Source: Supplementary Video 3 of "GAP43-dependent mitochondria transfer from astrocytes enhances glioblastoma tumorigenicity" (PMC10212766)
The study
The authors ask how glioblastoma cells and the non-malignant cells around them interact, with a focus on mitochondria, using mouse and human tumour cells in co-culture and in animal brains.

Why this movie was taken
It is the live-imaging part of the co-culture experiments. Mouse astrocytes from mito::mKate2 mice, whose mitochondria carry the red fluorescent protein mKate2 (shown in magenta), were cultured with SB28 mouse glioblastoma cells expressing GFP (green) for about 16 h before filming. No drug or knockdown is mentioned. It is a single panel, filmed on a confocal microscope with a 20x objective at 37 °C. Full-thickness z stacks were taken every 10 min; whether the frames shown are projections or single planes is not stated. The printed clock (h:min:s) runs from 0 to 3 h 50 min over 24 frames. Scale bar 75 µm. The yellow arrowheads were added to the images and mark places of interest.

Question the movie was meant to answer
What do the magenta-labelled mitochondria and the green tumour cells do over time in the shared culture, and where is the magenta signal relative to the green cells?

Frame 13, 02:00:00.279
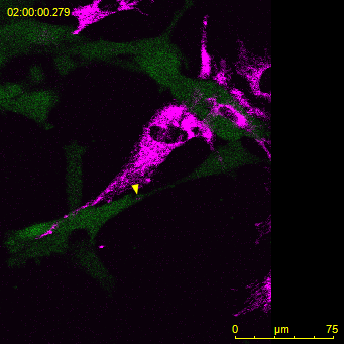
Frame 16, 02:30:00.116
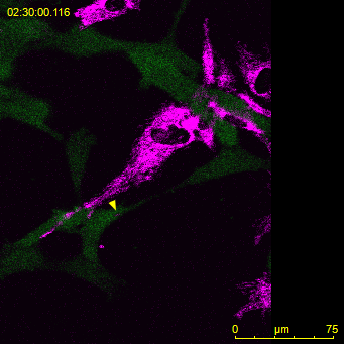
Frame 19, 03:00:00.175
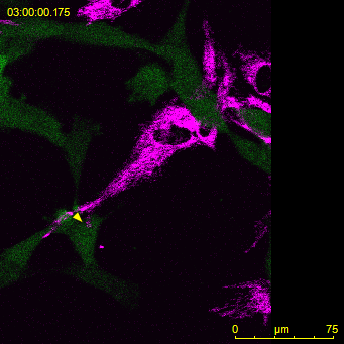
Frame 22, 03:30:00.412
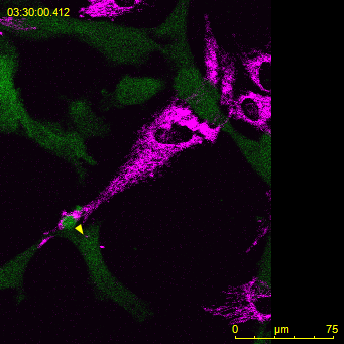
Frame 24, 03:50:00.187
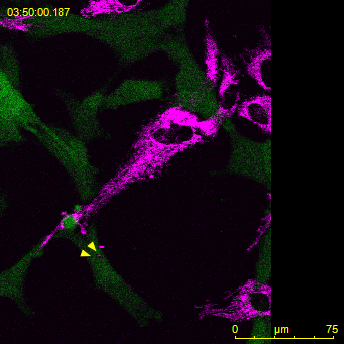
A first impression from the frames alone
A GFP-bright knob is bordered by astrocyte mKate2, suggesting tumour-to-astrocyte uptake. Seen: where tumour cells part around the astrocyte process, GFP condenses into a bright knob nearly 10 µm wide that remains after neighbouring tumour cytoplasm recoils; by 3:30 mKate2 is stronger around its rim than over its centre. Known: astrocytes can be phagocytic, and cells can take bites from neighbours. Inference: a torn tumour end may be held or partly enclosed by the astrocyte, so exchange at this contact could run opposite to the direction being tested. A rounded tumour end under a draped process is the ordinary alternative.

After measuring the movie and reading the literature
Round tumour blob sits beside an astrocyte arm
In one movie, one bright round piece of tumour cell about 10 µm wide stays against an astrocyte's arm while its neighbours pull back, but the astrocyte is seen on only one side of it and no break from the tumour cell can be seen, so uptake is not shown.

The deciding tests (a z section through the knob, an astrocyte membrane or lysosome label, longer filming) cannot be run here, so neither uptake nor its absence is proved. What follows rests on one knob in one movie.

Where several SB28 tumour cells meet an astrocyte process, a round green knob appears as they pull apart. It is real: about 9-10 µm wide and two to three times as bright as typical tumour cytoplasm in 8 of 8 frames. The magenta change is real too. Until 3:10 astrocyte mitochondria lie over the knob; from 3:20 its centre is nearly free of them and its edge is bright.

Uptake does not follow. The magenta border is open in 4 of 4 late frames; about a third of the rim, facing the tumour, is at background in frames 22-24. On that side green falls to the tumour arc's level without a deep gap in 5 of 5 frames, while the same profile resolves the gap to a nearby green bead. A narrow gap could be hidden by blur. The green does not fade and the knob is not carried towards the astrocyte body.

Some measurements lean the other way. The cap grows from 8 to 16 of 24 sectors and the tumour contact thins. Dips appear in other directions in frame 24. The knob does not re-extend. These keep partial wrapping or a torn, stuck fragment possible.

The knob may not condense at this spot. A bright spindle lies against the astrocyte tip from the first frame; that it becomes the knob is inferred, across a jump of about 18 µm. Extended Data Fig. 6c at 170 min shows a compact bright knob at the upper-left of the process, outside it, whereas movie frame 18 shows a weaker one. Optical plane or display must differ (inference), so part of the movie's change may be optical. Magenta lies on the opposite edge later in the movie; sliding, wrapping and plane change are not separable.

I favour a rounded tumour-cell end or small cell beside a draped process. A separate bead of about 4-5 µm has almost no green above it in 3 of 4 late frames, but a spot is already there at frames 9-11 and at 120 min in the figure, so its origin is uncertain.

The paper prints the knob without comment; its Methods attribute small GFP-positive host cells in vivo to phagocytosis. Astrocyte engulfment of corpses and tumour-to-astrocyte mitochondrial transfer are published. The other two videos cannot test this.

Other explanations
(a) Torn or shed tumour fragment stuck outside the astrocyte, about 15% for the knob. FOR: thinning contact, a nearby isolated bead. AGAINST: no deep gap in 5 of 5 frames at 255-270 degrees. The bead fits this better, but its parentage is inferred: a spot there is already visible at frames 9-11 and at 120 min in the figure, before the upper process withdraws. Reviewed migrasomes are 0.5-3 µm; the bead is larger, though 20x blur inflates width.
(b) Astrocyte phagocytosis or trogocytosis, about 7%. FOR: mKate2 leaves the core and the cap grows from 8 to 16 of 24 sectors; astrocytes engulf corpses and debris. AGAINST: cap never closes; GFP excess stays 350-454 in frames 20-24; knob stays in place; mKate2 marks mitochondria, so neither enclosure nor its absence is proved.
(c) Whole mitotic or dying SB28 cell: a form of the leading account; no nuclear or death marker. The legend does call the recipient a dividing cell.
(d) Focus or display difference: cannot make the knob but may explain part of its brightening and of the magenta change.
(e) Noise or repeated frames: excluded (8 of 8 frames, no identical frames). Saturation: ring means of the core are 57-135 of 255, so not an explanation for the shape.

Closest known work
Nearest opened: PMC3312890 (passages): cultured astrocyte processes adhere to, gather and engulf dead cells and debris in time-lapse. Same: an astrocyte process holding a round body. Differs: injured neural culture, dead cells, engulfment shown by electron microscopy and confocal. 
PMC13578765 (passages): bidirectional mitochondrial transfer between GBM cells and astrocytes; same direction as proposed here, but organelles through nanotubes. PMC8282675 (passages): tumour mitochondria to astrocytes by nanotubes. PMC9592609 (passages): astrocytes phagocytose microglial debris. PMC11473597 (passages): migrasomes left by migrating cells, sometimes engulfed. PMC5316642 (search opening only): astrocytes engulf macrophage material.
LEFT AS NEW: only one unexplained glioma-astrocyte contact with a rounded tumour body; uptake is not shown. My searches showed no film of astrocytes biting live glioma cells, which is weak evidence of absence.

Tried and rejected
Checks failed and were repeated as checks. Blob tracking is ambiguous at frames 15-16, where the bright body merges with the tumour sheet. The rounded-cell brightness control was truncated and includes arrowheads; not used. Sector test rejected a closed ring. Gap test found no deep gap at 255-270 degrees, with the knob-bead gap as positive control, but did find dips in other directions (285-300 degrees, frame 24). Arrowhead pixels were masked; the arrowhead lies on or near the knob in frames 19-22, most in frame 21, which weakens those frames. I withdraw my earlier wording that the bead was clearly left by the withdrawing process, and that it stayed isolated in all four frames.

